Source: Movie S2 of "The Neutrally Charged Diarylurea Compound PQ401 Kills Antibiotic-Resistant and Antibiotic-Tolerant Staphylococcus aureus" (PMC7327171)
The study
The authors test PQ401, a known inhibitor of the IGF-1 receptor, as an antimicrobial against S. aureus, and ask whether and how it acts on lipid membranes. They use bacteria, red blood cells, simulations and artificial vesicles.

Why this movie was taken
It is the solvent (vehicle) control for the vesicle experiments, with 0.1% DMSO and no PQ401. No living cell is filmed. The object is a giant unilamellar vesicle (GUV), an artificial sphere bounded by a single lipid bilayer, made of DOPC/DOPG (7:3) to mimic the negatively charged S. aureus membrane. The grey signal is a rhodamine-labelled lipid (18:1 Liss Rhod PE, 0.05%) in the membrane. Vesicles were made in sucrose, diluted in a glucose-containing solution, left to settle on the well bottom, and imaged by fluorescence microscopy with a 63× objective. Single panel; DMSO was added at t = 0 s; the printed clock runs from 0 to 348.540 s. Scale bar 20 µm.

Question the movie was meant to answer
After the solvent alone is added, does the vesicle change in shape, membrane appearance or integrity over time, and if so, when and how?

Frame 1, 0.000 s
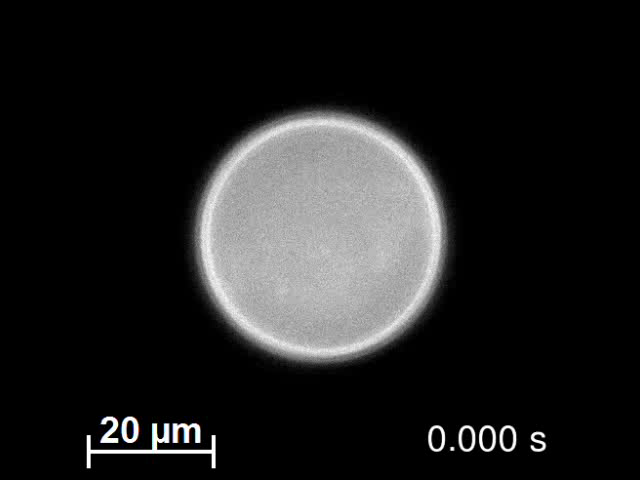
The vesicle is a single closed bilayer of DOPC and DOPG, with no proteins, wall or metabolism, so its shape depends only on lipid packing, membrane tension and the osmotic balance across it. About three lipids in ten carry DOPG's negative charge, a stand-in for the anionic *S. aureus* membrane. Both lipids have unsaturated oleoyl chains, and such mixtures are known to be fluid and evenly mixed at room temperature. The bilayer lets water through but largely holds back sugars; the denser sucrose inside keeps the vesicle settled on the well bottom.

At this moment the membrane is closed, smooth and probably under some tension: its outline is nearly a perfect circle about 38 µm across, with no visible buds, folds, tubes or gaps. The rhodamine lipid forms an even rim where the bilayer is seen edge-on; the grey interior is most likely out-of-focus membrane above and below, not dye inside, so it cannot report leakage. Faint uneven patches there are too weak to call lipid domains. One small brighter spot, about 10 µm from the centre, is probably a lipid clump or nested vesicle; since it is present at time zero, it was probably left from preparation and not made by the solvent.

DMSO has just been added at 0.1%. The control asks whether this solvent alone, or simply time and handling, can bend, aggregate or rupture the bilayer, which would otherwise be wrongly credited to PQ401.

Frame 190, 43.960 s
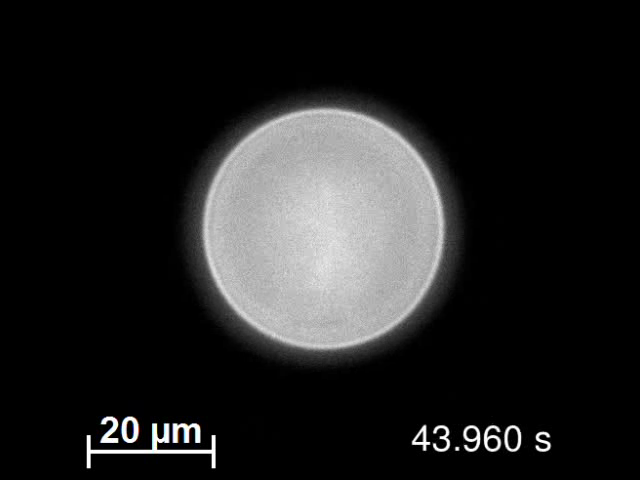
The bilayer stays intact through the first 44 s with solvent: the vesicle remains round and closed, with no bud, tube, fold or gap in its outline. Its diameter is still about 38 µm, and small apparent differences lie within what the changing sharpness of the rim allows, so there is no evidence of osmotic swelling or shrinkage.

The membrane also comes through rough handling. Between about 20 and 33 s the vesicle jumps repeatedly by 2–5 µm and its rim blurs; at 23.0 s one exposure smears it by roughly 12 µm, and by 23.7 s it is back. It ends within 1.5 µm of its starting place. So abrupt a there-and-back movement suggests a bump or stage movement more than liquid stirred by the addition.

During this disturbance the rhodamine-lipid rim becomes thinner, with a halo outside and a brighter centre. These changes fit a shift in focal height, which collects more light from membrane above or below, better than lipid leaving the rim. Before it, a compact lipid spot about 1 µm wide moves some 4 µm toward the centre between 2.8 and 8.4 s, which free diffusion could explain. After it, a broad patch lies about 8–12 µm off-centre from 31 s. Neither shows domains or aggregation caused by DMSO.

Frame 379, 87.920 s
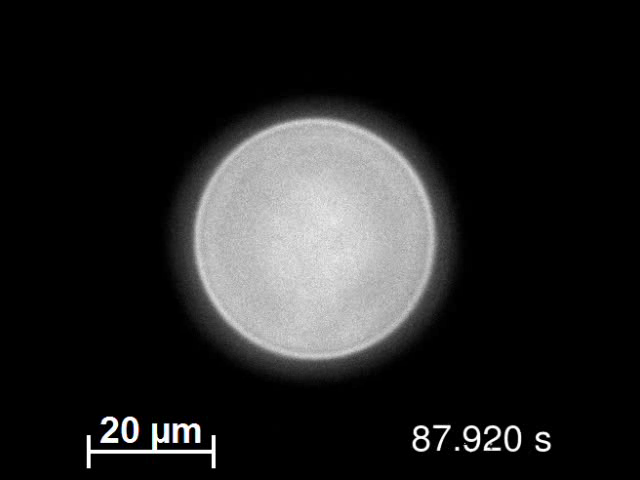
The bilayer stays stable under the solvent for another 44 s. Its outline remains a closed circle about 38 µm across, so it shows no net swelling or shrinkage, and no bud, fold or lasting gap appears. This is what 0.1% DMSO should do: it amounts to only about 14 mM and crosses bilayers quickly, so it should leave no lasting osmotic imbalance. In other work, simulated bilayers loosen and thin at DMSO levels up to about 10 mol%, and stable giant vesicles can be formed in 5% DMSO [PMC7376087]. A small sugar leak would still go unseen, because only the membrane is labelled.

At 59.3 s the vesicle is jolted again: a single exposure smears it by some 13 µm along the same line as the jolt at 23 s, and by 60.0 s it is back, round and crisp. The stretched outline is therefore motion blur, not a stretched or leaking membrane, and a repeat so long after the addition favours stage movement over stirred liquid. Otherwise the vesicle wanders by 2–4 µm.

The interior patches change form but not at random. A broad brighter area stays on the same side of the vesicle, about 8–15 µm from the centre, throughout, and a small spot holds near the centre from 64 to 70 s. They are more likely lipid material out of focus than fleeting domains.

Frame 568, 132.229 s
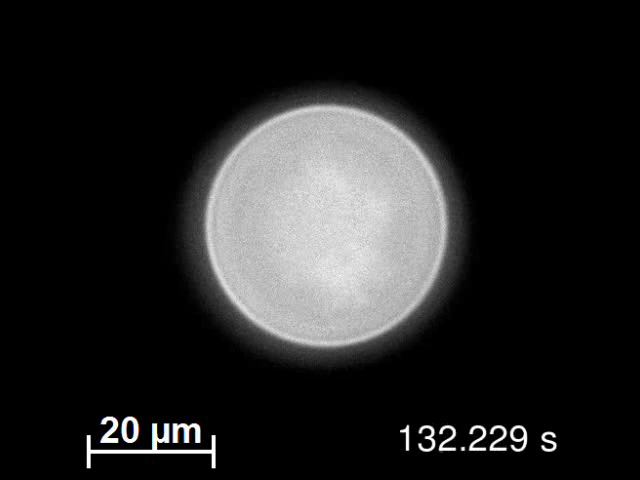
The bilayer again holds its shape, so more than two minutes of 0.1% DMSO has not visibly bent, budded or opened it. The outline stays circular at about 38 µm, and the rhodamine-lipid rim is continuous and even. The lack of visible undulation still fits a membrane under some tension, though wobbles finer than the optics can resolve would be missed. The whole vesicle continues to wander by 1–3 µm, without deforming.

The broad off-centre patch lasts through the whole interval, staying on the same side of the vesicle about 8–14 µm from the centre while its form changes. Labelled lipids in DOPC, DOPG and DOPE vesicles are reported to diffuse at around 1 µm² per second [PMC7322398], so a chance cluster a few micrometres wide in a fluid bilayer should spread out within seconds to tens of seconds. The patch is therefore more likely out-of-focus lipid material inside or against the vesicle, and nothing at the rim suggests solvent-driven aggregation.

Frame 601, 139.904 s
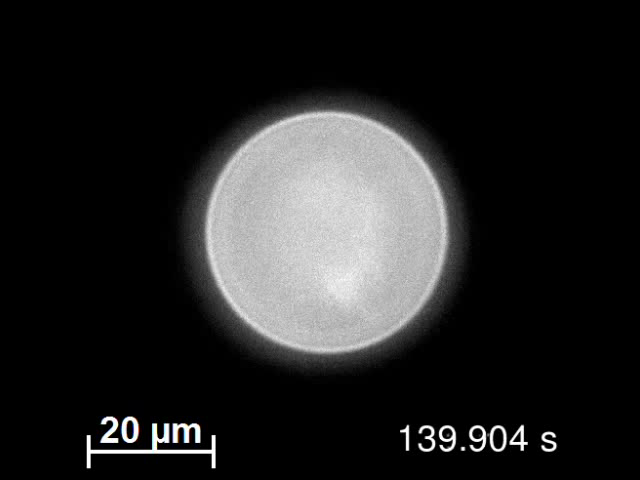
The bilayer itself does not visibly respond over these eight seconds: its outline stays circular and closed at about 38 µm, and the rhodamine-lipid rim remains continuous. At 139.2 s another brief jolt smears the vesicle by several micrometres in one exposure, again along the same line as the earlier ones; by 139.9 s it is round and sharp, about 1 µm from where it began, so the blur is movement and not membrane damage.

What changes is the lipid signal within the outline. The off-centre patch persists and gathers, with some fluctuation, from a diffuse cloud into a brighter spot about 5 µm across. It was already bright at 138.5 s, so the jolt did not cause the gathering. A faint compact spot also shows beside it at 138.5 s. The patch stays within a couple of micrometres of the same place relative to the vesicle, so it is probably enclosed by or attached to the membrane rather than drifting freely outside. A small internal vesicle or lipid clump turning or moving toward focus would explain this. Slow aggregation on the upper or lower membrane cannot be excluded from one focal plane, but the unchanged rim gives it no support, and the timing alone does not implicate DMSO.

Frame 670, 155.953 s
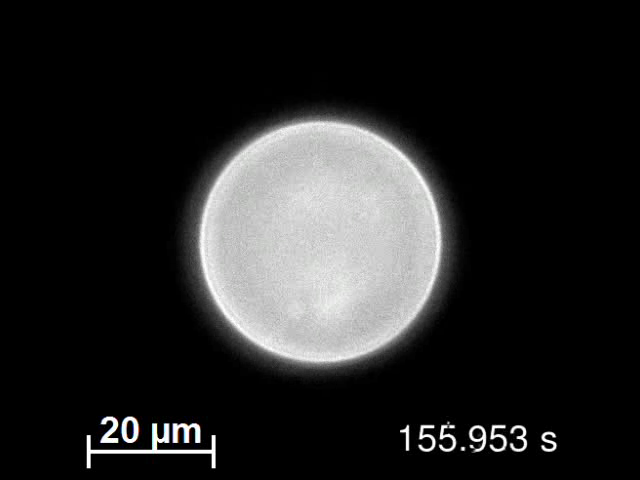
The bilayer still keeps its closed, round outline at about 38 µm after some 156 s in the solvent, with no bud, fold or leak-sized gap.

The patch that had gathered by 140 s loosens again into a broad, shifting cloud, so the gathering was not the start of progressive aggregation; lipid material moving through focus remains the simpler reading. The separate compact spot beside it, roughly 1–2 µm wide, becomes clear by about 142 s and stays within a micrometre or so of one place relative to the vesicle until 153 s, then blurs. A free particle of this size would be expected to diffuse several micrometres in that time, so the spot is probably a small lipid clump or vesicle tethered to the membrane, though its depth is unknown.

Between 153 and 156 s the rhodamine-lipid rim brightens and its halo tightens while the spot blurs. This fits a focal shift better than lipid gathering at the rim.

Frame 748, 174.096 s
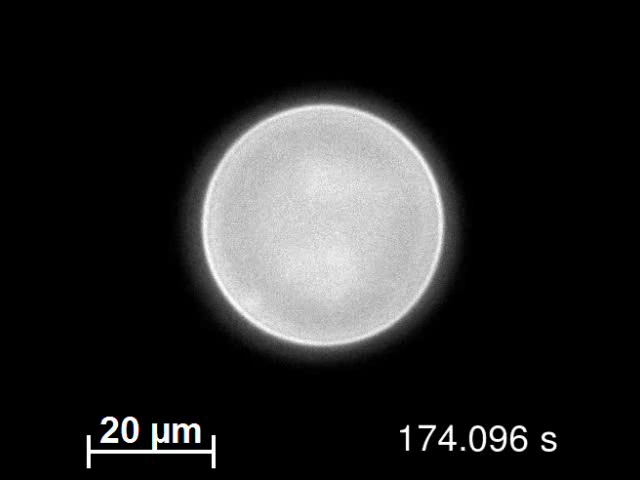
The bilayer itself stays unchanged, a closed circle about 38 µm across, while a small piece of lipid material travels across the vesicle. What is probably the earlier spot moves outward from about 12 to 16 µm from the centre between 156 and 162 s, pauses until about 165 s, then works its way about 5 µm along the curve of the rim, roughly 3 µm inside it, by 174 s.

The spot is therefore not fixed in place as I thought, though it may still be attached, since an anchor in a fluid bilayer can slide. It covers a net 7 µm or so in 18 s, with a pause and small reversals. A free 1 µm particle in sucrose would typically diffuse about 5 µm in that time, so Brownian motion could account for the path and flow is not needed. The broad off-centre patch does not follow it, so the whole vesicle turning as one body is less likely, unless the two lie at different depths.

The rhodamine-lipid rim stays even as the spot passes, showing no bud, pore or local accumulation.

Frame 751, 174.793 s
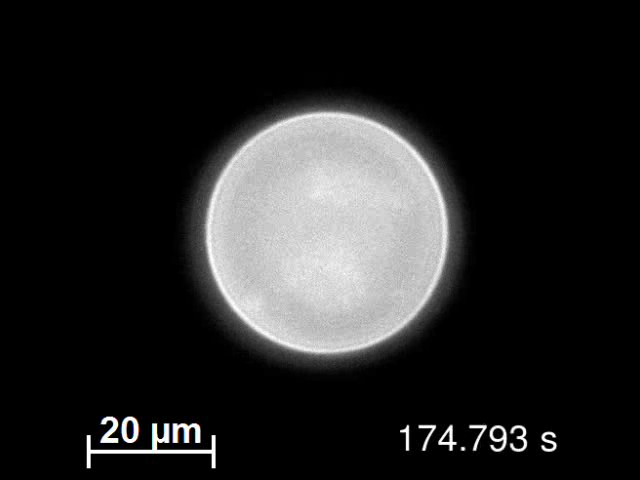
The bilayer shows no response to the solvent over this 0.7 s; the vesicle only shifts as a whole, by a little over 1 µm, while its outline stays circular, closed and about 38 µm across. Thermal motion cannot explain the step: a sphere this large in water should diffuse less than about 0.2 µm in that time, and even less beside the well bottom. Liquid flow, stage movement or re-alignment of the images could produce it, and these frames cannot separate them; the vesicle shows no deformation in any case. The slight softening of the rhodamine-lipid rim fits movement or a small focus change, not lipid loss.

The diffuse spot near the rim and the broad interior patches move with the vesicle to within about 1 µm, which is as well as such blurred material can be placed. That fits lipid material enclosed by or attached to the membrane, although a shift of the whole picture would move everything together. The interval is too short to test whether the spot is still sliding along the rim.

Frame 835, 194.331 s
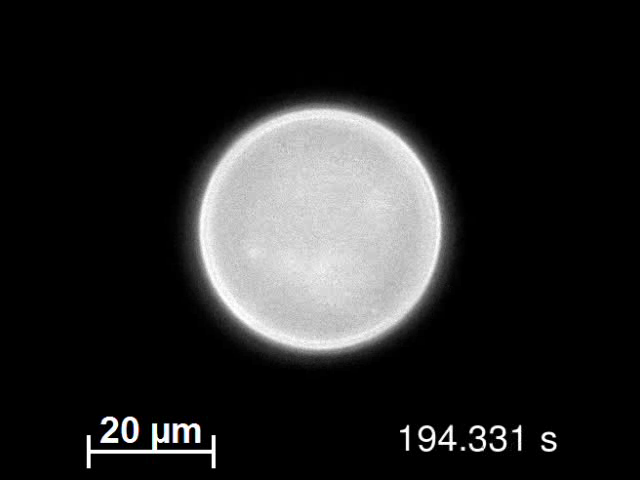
The bilayer keeps its circular, closed outline at about 38 µm, so after more than three minutes the solvent has still not bent or opened it. By 194 s the rhodamine-lipid rim has a broader inner band, but it appears around the whole circumference as the outer halo tightens and the interior patches fade, which fits a focal shift better than membrane thickening.

The lipid spot, if the same object throughout, lingers near the rim until about 177 s, turns back some 3 µm by 180 s, and then leaves the rim: between 181 and 194 s it moves from about 15 to 11 µm from the vesicle centre and becomes more compact. This reversal gives no support to steady transport; diffusion, perhaps with weak recirculation of the enclosed sucrose, is enough. Membrane 11 µm from the centre would lie some 15 µm above or below the midplane, too far to look this compact while the rim is near focus. The spot is therefore probably a small vesicle or clump inside the lumen, not on the membrane.

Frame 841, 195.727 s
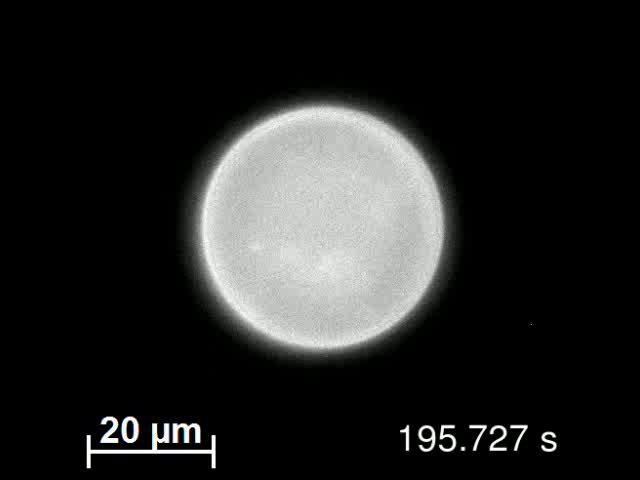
The bilayer comes through an abrupt jolt unchanged: around 195.0 s the whole vesicle is displaced by up to roughly 35 µm, partly out of view, and by 195.7 s it is back within about 0.5 µm of its starting place, round, closed and still about 38 µm across. The column seen mid-jolt is motion blur during the exposure rather than a stretched membrane, since it stays one vesicle diameter wide. It is the largest of several such jolts, after those near 23, 59 and 139 s, all along the same line.

A bump or stage movement, perhaps someone re-centring the vesicle, is the likeliest cause, because a flow strong enough to do this would hardly return the vesicle so exactly or leave the lipid spot within 1 µm of its place relative to the rim. This also tips my earlier uncertainty about the wandering toward stage movement. Even a real flow of 100 µm per second would add membrane stress thousands of times below the 5–7 mN/m at which similar DOPG/DOPC vesicles rupture [PMC9040846].

The rhodamine-lipid rim looks softer afterward, all around the vesicle, which fits a small focus shift.

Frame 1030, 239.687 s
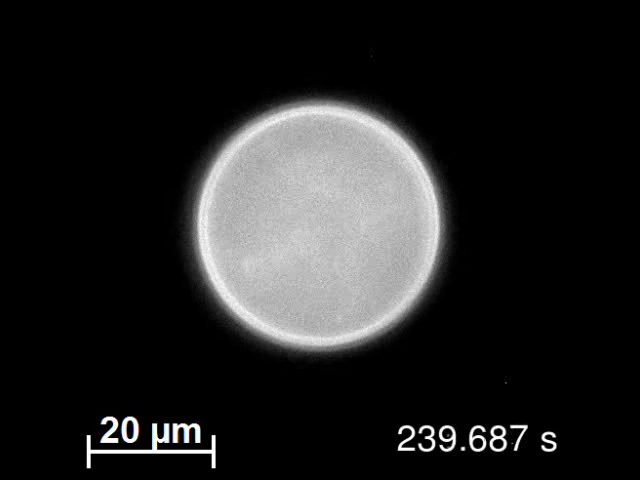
The bilayer still does not visibly respond after almost four minutes in 0.1% DMSO. It keeps a continuous circular outline about 38 µm across, with no delayed bud, tube or collapse following the jolt. Near 223 s the rim and the interior dim together by about 6–7% within roughly 3 s; a change of lamp or exposure explains this, since lipid leaving the rim would not darken both alike. By 240 s the rhodamine-lipid rim is a broad, even band while the interior patches fade, the same pairing seen near 194 s, so another focal shift is likelier than lipid moving into the rim.

The lipid spot, if it is the same one, wanders between about 11 and 14 µm from the centre and ends at about 12.5 µm. With no net transport, steady lumen flow becomes less likely, and a loose tether or a clump larger than it looks is possible again. A second small cluster becomes recognisable elsewhere in the vesicle, 11–15 µm from the centre, from about 220 s; it could be another nested vesicle coming into focus.

Two pin-sharp dots outside, some 55 µm apart, glide about 10 µm in lockstep past the vesicle. They are probably camera defects, which would mean the picture is kept centred on a vesicle moving slowly, about 0.2 µm per second, across the detector. Its apparent wandering then measures no force on the membrane.

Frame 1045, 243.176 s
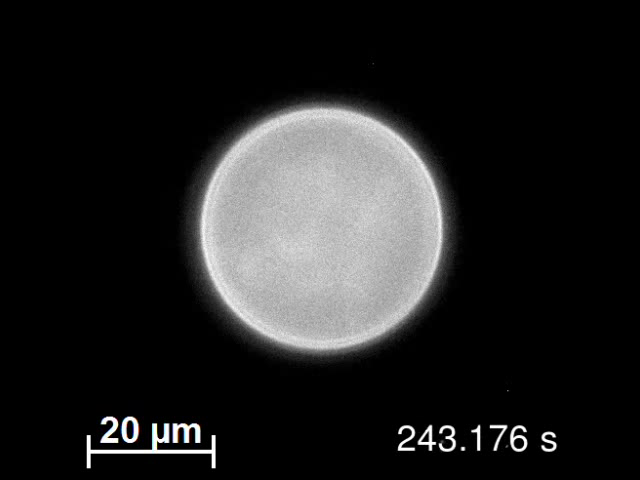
The bilayer shows no response to the solvent over these 3.5 s, keeping a closed, circular outline about 38 µm across with no bud or gap. The rhodamine-lipid rim narrows to a finer edge with a wider halo while the interior patches become easier to see. This reverses the change seen just before 240 s, so focus, rather than lipid leaving and re-entering the rim, explains both.

The lipid spot stays roughly 13–15 µm from the centre, alternately blurred and compact, and shows no net transport.

The whole vesicle steps about 1 µm between 242.5 and 243.2 s, and a sharp dot outside takes nearly the same step after holding still. A shared jump fits a shift of the whole picture during alignment better than flow pushing the vesicle, so such steps cannot be read as physical motion or stress on the membrane.

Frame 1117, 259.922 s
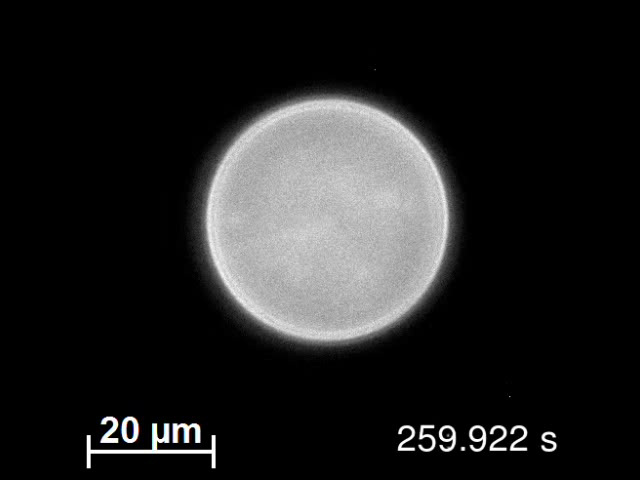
The bilayer stays unchanged past four minutes in 0.1% DMSO: it remains closed and round at about 38 µm, with an even rhodamine-lipid rim and no bud, tube or gap. Its outline shifts only 1–2 µm as a whole.

The two dots outside again make nearly the same small steps while the vesicle drifts differently. Such sharp points moving in lockstep remain more likely camera defects shifted by digital alignment than particles in flow, so motion between vesicle and view cannot be used to judge forces on the membrane.

Inside, the lipid spot, if it is the same one, wanders between 11 and 15 µm from the centre, compact by 249 s and again at 254 s, blurred at 257 s, then compact once more by 259–260 s about 14.5 µm from the centre, close to the rim. Steps of 1–4 µm per 3 s fit Brownian motion of a submicrometre clump or vesicle in the lumen, so no solvent effect or steady flow is needed.

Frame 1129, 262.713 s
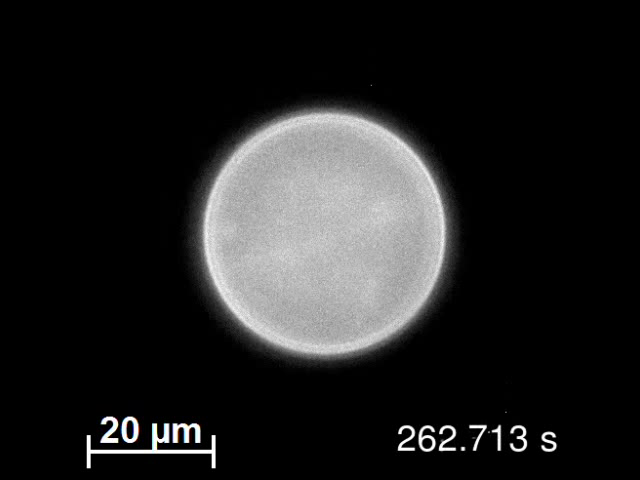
The bilayer still gives no response to the solvent: it remains closed, round and about 38 µm across, with a continuous rhodamine-lipid rim and no bud, fold or gap. The vesicle's displacement of a little over 2 µm is almost entirely shared by both outside dots, leaving only about 0.3 µm between vesicle and dots. This again points to a shift of the whole view, not a force on the membrane.

Inside, the lipid spot about 4 µm from the rim is compact at 260.6–261.3 s and softens by 262.7 s while staying about 15 µm from the centre. Its near-standstill over some 2 s is less than a free submicrometre particle would typically wander, so a tether or larger clump remains possible, though so short a track decides little.

The main change is a faint, straight band, roughly 15 µm long, that sharpens from a diffuse cloud by 262–262.7 s, running from near the rim toward the vesicle centre. A fluid-phase domain would round up under line tension, so a lipid strand or tubule coming closer to focus is likelier. The broad patch on the other side of the vesicle holds its place, and nothing suggests growing aggregation.

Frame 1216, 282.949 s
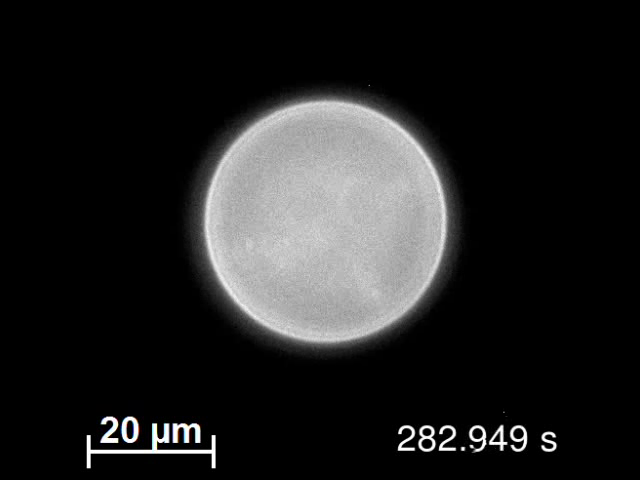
The bilayer still shows no response to the solvent at 283 s: it stays closed, round and about 38 µm across, with a continuous rhodamine-lipid rim and no bud, tube or gap. The vesicle drifts about 2 µm relative to the outside dots, gradually this time rather than in a jump, and without deforming.

The straight band lasts only until about 265 s before loosening into a cloud, so it was no lasting tube. The lipid spot, if it is the same one, moves from about 16 µm from the centre at 265 s, sharpens near 14 µm at 270 s, reaches about 10 µm at 276 s, and is near 12.5 µm at 283 s. This excursion weakens the tether I reopened in my last note and favours a small vesicle or clump wandering in the sucrose lumen. The second cluster, in the same part of the vesicle as near 220–240 s, stays about 13–14 µm from the centre, within about 1 µm of one place, from 270 s onward. It is probably larger or attached to membrane. Because the two move independently, rotation of the whole vesicle cannot explain the motion, and neither cluster shows progressive growth.

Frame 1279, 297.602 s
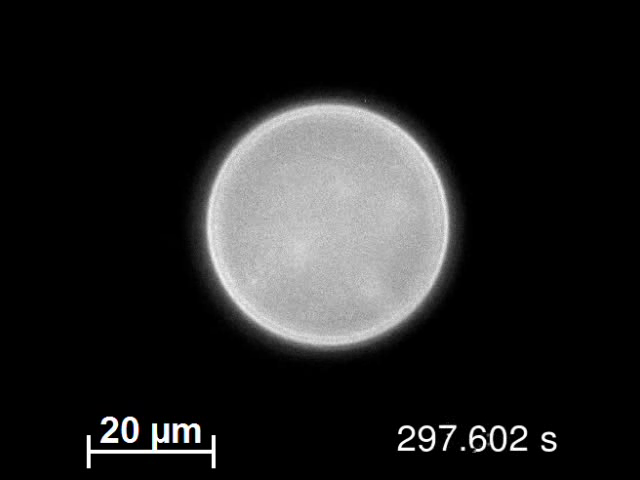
The bilayer still shows no response after almost five minutes in 0.1% DMSO: it remains closed, round and about 38 µm across, with an even rhodamine-lipid rim and no bud, tube or pore. The larger jumps are again mostly shared by an outside dot, leaving only a gradual vesicle drift of about 2 µm.

Inside, the lipid spot shifts about 2 µm inward by 286 s, then stays within roughly 2 µm of one place, 10–12 µm from the centre, until about 296.5 s. A free 1 µm particle in this sucrose would typically wander 3–4 µm in that time, so a larger clump or loose tether regains some weight; one track cannot decide. A further faint spot appears nearer the rim, about 15–16 µm from the centre, from about 290 s; both are visible together near 294 s, so they are separate objects. The second cluster does not disperse: it holds 14–15 µm from the centre and draws out into a short streak.

By 297.6 s the rim has a broad inner band and the inner spot has given way to a diffuse patch, while the spot nearer the rim remains. This fits a focal shift. Nothing suggests progressive aggregation.

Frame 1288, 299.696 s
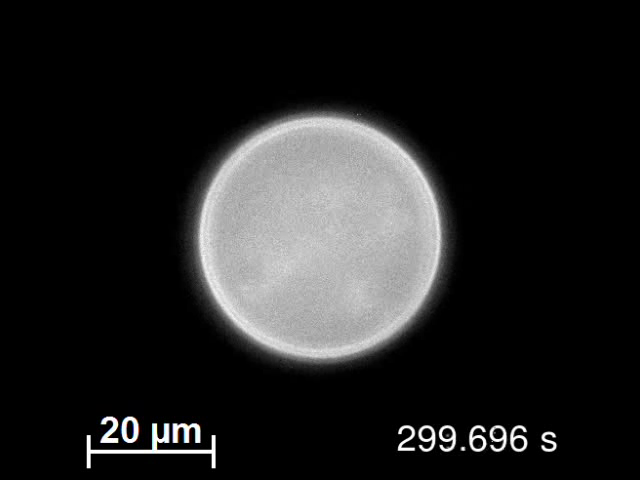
The bilayer still shows no response at five minutes in 0.1% DMSO: it remains closed and circular at about 38 µm, with a continuous rhodamine-lipid rim and no bud, tube or gap in its outline. The vesicle shifts about 2.4 µm in all, but an outside dot shares all but roughly 0.4 µm, so this says little about forces on the membrane.

Inside, the diffuse patch about 6 µm from the centre stretches by 298.3 s into a faint band roughly 10–12 µm long, reaching toward the spot near the rim, and the band persists to 299.7 s. The rim stays sharp, so motion blur is unlikely. A fluid-phase domain would normally round up under line tension; overlapping blurred clumps or a lipid strand out of focus are likelier. The second patch holds its place within about 0.5 µm.

The spot stays 14–15 µm from the centre and blurs as the rim's inner band broadens, which fits a continuing focal shift rather than aggregation or membrane thickening.

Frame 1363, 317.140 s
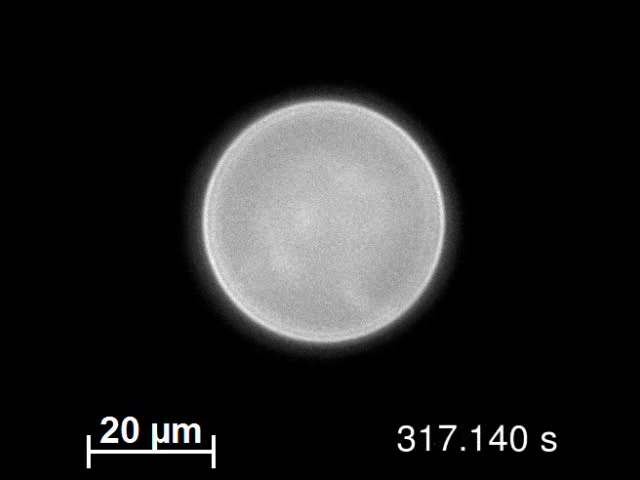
The bilayer still does not respond to the solvent past 317 s: it stays closed, circular and about 38 µm across, with a continuous rhodamine-lipid rim and no bud, tube or gap.

Inside, the faint band does not last. It shortens by 302.5 s, spreads toward the vesicle centre, and by 308 s gives way to two diffuse patches roughly 6–9 µm apart, which remain recognisable at 317 s. This favours overlapping out-of-focus clumps over the single strand I offered earlier, though the patches are too vague to follow individually with confidence. They neither merge nor brighten steadily, so the lipid shows no progressive aggregation. The compact spot near the rim shows again at 306–309 s, about 15.5 µm from the centre, and then can no longer be identified.

The second patch, if it is the same one, moves from about 11 to 13 µm from the centre and looks streaked, so its earlier stillness was not firm anchorage. The rim brightens around 314 s, then becomes a finer edge with a wider halo; changing focus still explains this better than lipid leaving it.

